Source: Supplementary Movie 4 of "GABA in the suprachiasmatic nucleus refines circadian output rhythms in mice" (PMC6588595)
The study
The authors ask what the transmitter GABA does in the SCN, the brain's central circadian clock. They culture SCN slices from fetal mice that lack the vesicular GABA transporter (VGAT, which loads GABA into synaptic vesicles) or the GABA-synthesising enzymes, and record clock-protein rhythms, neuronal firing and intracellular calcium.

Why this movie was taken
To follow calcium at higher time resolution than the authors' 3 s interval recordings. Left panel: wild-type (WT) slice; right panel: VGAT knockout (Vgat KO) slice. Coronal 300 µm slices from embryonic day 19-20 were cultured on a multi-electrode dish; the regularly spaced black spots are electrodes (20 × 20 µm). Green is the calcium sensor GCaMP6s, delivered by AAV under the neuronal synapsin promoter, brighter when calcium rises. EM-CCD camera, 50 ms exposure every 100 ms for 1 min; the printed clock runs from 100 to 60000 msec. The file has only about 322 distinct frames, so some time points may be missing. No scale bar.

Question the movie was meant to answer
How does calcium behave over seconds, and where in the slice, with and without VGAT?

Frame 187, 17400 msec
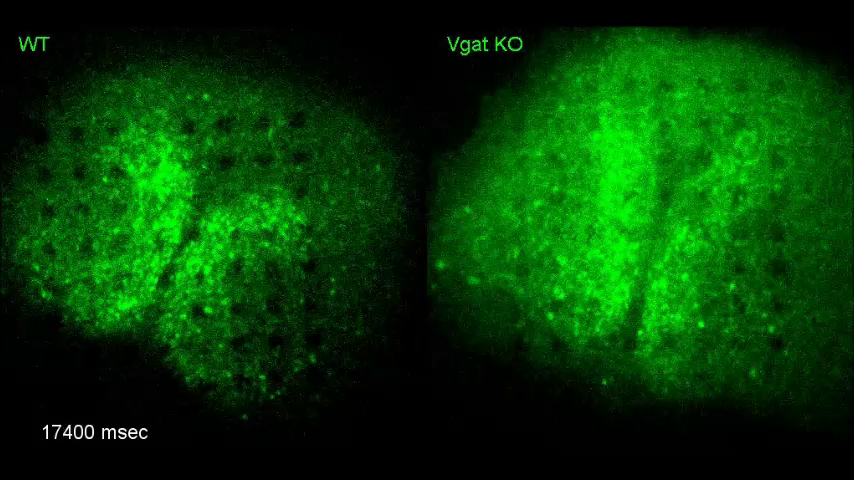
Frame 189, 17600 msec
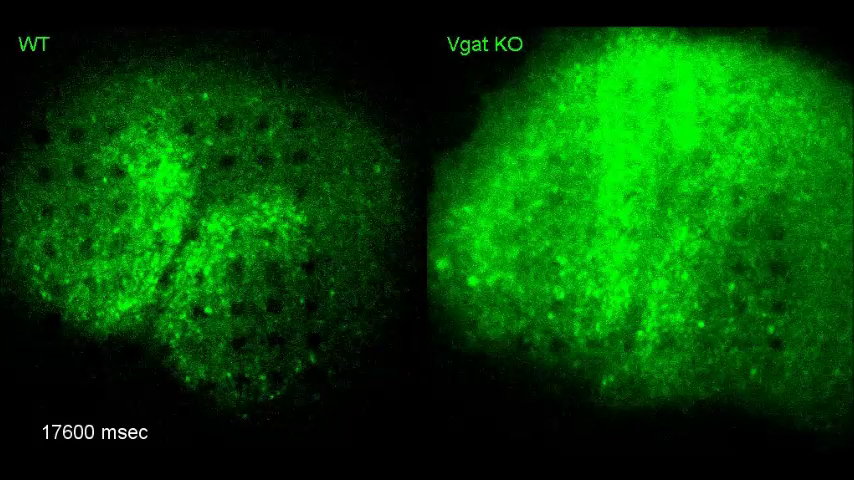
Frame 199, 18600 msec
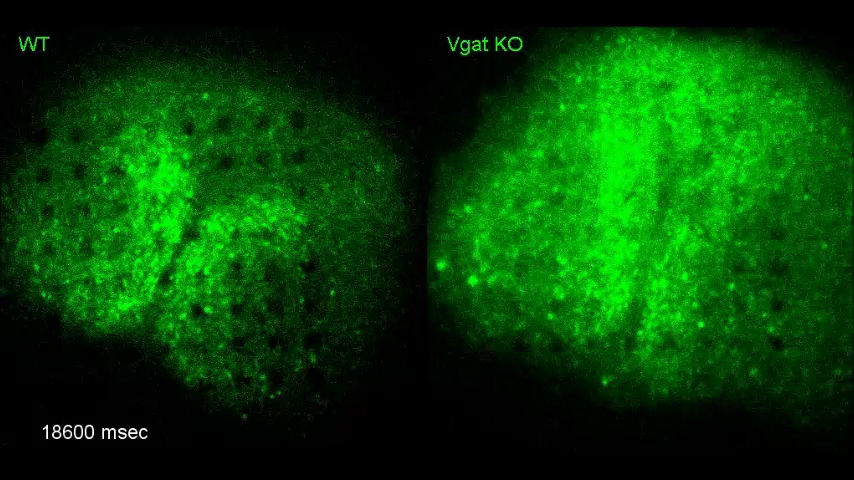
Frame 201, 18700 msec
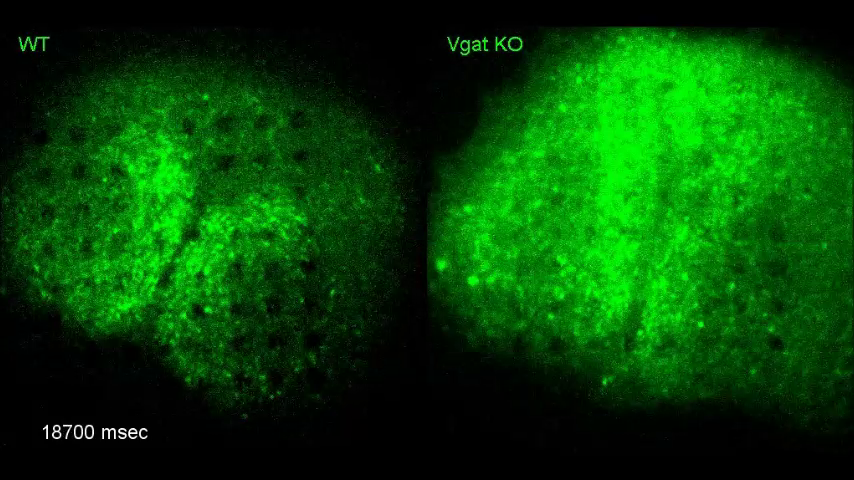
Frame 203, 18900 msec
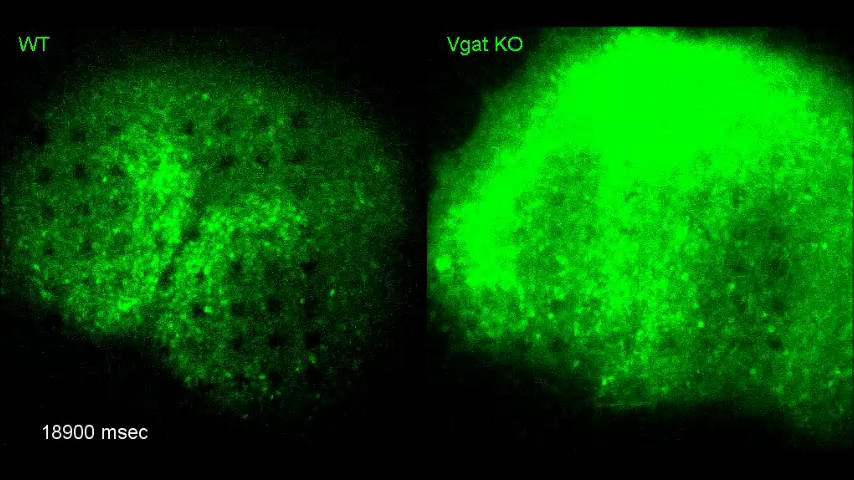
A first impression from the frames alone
The burst wraps around the SCN and reverses the tissue contrast: the SCN ovals become the dimmest part of the discharge. Seen: GCaMP6s saturates dorsally, in both flanks and at the far-lateral edge, while a compact oval beside the cleft stays dim with a fairly sharp border through the plateau (frames 203-243). Notes: unsaturated SCN cells keep the same contrast with their neighbours. Established knowledge: nearly all SCN neurons are GABAergic, so they should lose vesicular release as well. Inference: loss of inhibition synchronises only tissue with recurrent excitation, and the SCN lacks enough of it or is not efficiently excited by its neighbours. The display ceiling leaves much of the medial band untested.

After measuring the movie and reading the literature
Calcium bursts are weaker inside the brain's clock
In one mouse brain slice lacking the GABA-loading transporter, repeated calcium bursts brightened the tissue around both halves of the circadian clock far more than the clock itself, and part or most of the clock's small rise may be light spilled from its neighbours.

What is missing comes first: all KO views are one slice, the display clips, and no movie tests where the burst starts or why the clock responds weakly.

In that slice, lacking VGAT, one calcium burst fills the tissue near 17-25 s. The paper calls such spikes synchronous throughout the entire SCN slice. The pixels show a strong regional difference. I overlaid the clock-protein image from Movie 2. The weakly responding zone is the SCN, both lobes. The first reader saw mainly one lateral oval because the medial bands are bright at rest and clip. The small first surge largely avoids clipping: deep SCN rises about 11 units, tissue just outside 73 (right) and 101 (left), although the SCN is brighter at rest. The surge fills the dorsal arch, flanks and cleft wall.

It repeats. SCN rise is below surround rise in 10 of 10 large Movie 3 peaks (ratio 0.29-0.41) and 7 of 7 testable Movie 2 frames (0.25-0.71); three more are clipped and untestable. The 39 h frame, hardly clipped, is a weak example at 0.60. WT shows nothing comparable.

Do SCN cells join? Outside, the rise follows cellular texture (slope 0.36-1.19); in the SCN it does not (-0.14 to 0.04). The SCN rise fades from edge to centre, as spilled light would. Four results cut the other way: fine texture per unit of rise is similar in both regions, the SCN is 0.2-0.3 s late, it is relatively larger in the main burst, and blur fits with short range leave 6-15 units unexplained. Late clipped dorsal light could cause some of this; so could a modest real response. I do not claim silence.

Electrical data caution further. The paper reports bursts on all SCN electrodes; Fig. 4h shows them on three electrodes with a plain calcium rise along a line in the SCN, and Supplementary Fig. 2 on many SCN-labelled electrodes of other slices. These may be SCN cells with small calcium signals or incoming axons. The claim is therefore 'small somatic calcium response', not 'the SCN does not fire'.

More recurrent excitation outside than inside fits established knowledge that SCN neurons are nearly all GABAergic, but is inference. The authors acknowledge disinhibition and non-SCN bursts, and Fig. 4 holds hints, but they do not plot the contrast. I found no paper that does; one recalled precedent could not be reached. Unclipped files from several slices, glutamate blockers and an SCN-isolating cut would decide it.

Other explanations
1. SCN fires fully with the burst, as the authors say, but with small somatic calcium per spike (about 30%; compatible with the observation, contrary to 'SCN does not take part'). For: the paper says bursts were detected in all SCN electrodes in synchrony, six VGAT KO slices in its correlation analysis; Fig. 4h shows spikes on three electrodes and a rise along a line in the SCN; Supp. Fig. 2b shows bursts on many SCN-boxed electrodes, though some boxes are nearly flat. Against: multiunit records may include incoming axons, and positions of the Fig. 4h electrodes are not given.
2. Display saturation (<5%). Against: first surge and small events, little clipped, show the stronger contrast.
3. SCN sensor weakly expressed or near its ceiling (about 10%). For: bright SCN baseline, expression uncalibrated. Against: at 34 h, resting core 76 and unclipped ring 26, the contrast persists; SCN GCaMP shows a wide circadian range.
4. Weak zone is not SCN (<3%). Against: PER2::LUC overlap.
5. Different focal depth. SCN cells are resolved at rest; not fully excluded.

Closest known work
Nearest paper opened: PMC6588595 (source). Same slice and bursts, disinhibition and non-SCN bursting acknowledged; it claims the SCN spikes with the whole slice and makes no spatial comparison. What is left as new: the calcium rise is much smaller in the PER2::LUC-defined SCN than around it, in one slice. PMC11612841 (opened, passages around search words): adult SCN and SPZ Vgat deletion; the passages seen describe no calcium bursts or regional difference. Abstracts only, not opened: PMC10214171 (SCN GABA, astrocytes); PMC7618808 and PMC13035435 (synchronised arcuate kisspeptin bursts, AMPA-dependent in the first; different nucleus). Recalled, not found in three searches and not opened: a 2018 PNAS paper from the Honma group on ultradian calcium rhythms stronger in PVN/SPZ than SCN. If as recalled it is the closest precedent and lowers novelty.

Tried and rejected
Clipping as cause: rejected by first surge and small events. Purely proportional haze: not sufficient on ratio and timing, but not excluded because dorsal sources clip. Off-tissue scatter gauge: 1-6 units near the black floor, unusable. Fine structure per unit rise: no SCN/outside difference, counts against a soma-level exemption. Soma slopes in Movie 2: non-burst controls already give -0.2 to -0.3, not usable. Movie 3 f43-76 and f205 with ratio above 1: small baseline drift caught by the detector. Cleft ROI empty or tiny, dropped. Circadian dependence of the contrast: untestable because of clipping. Movie 1's last frames were left out of the jump measure.

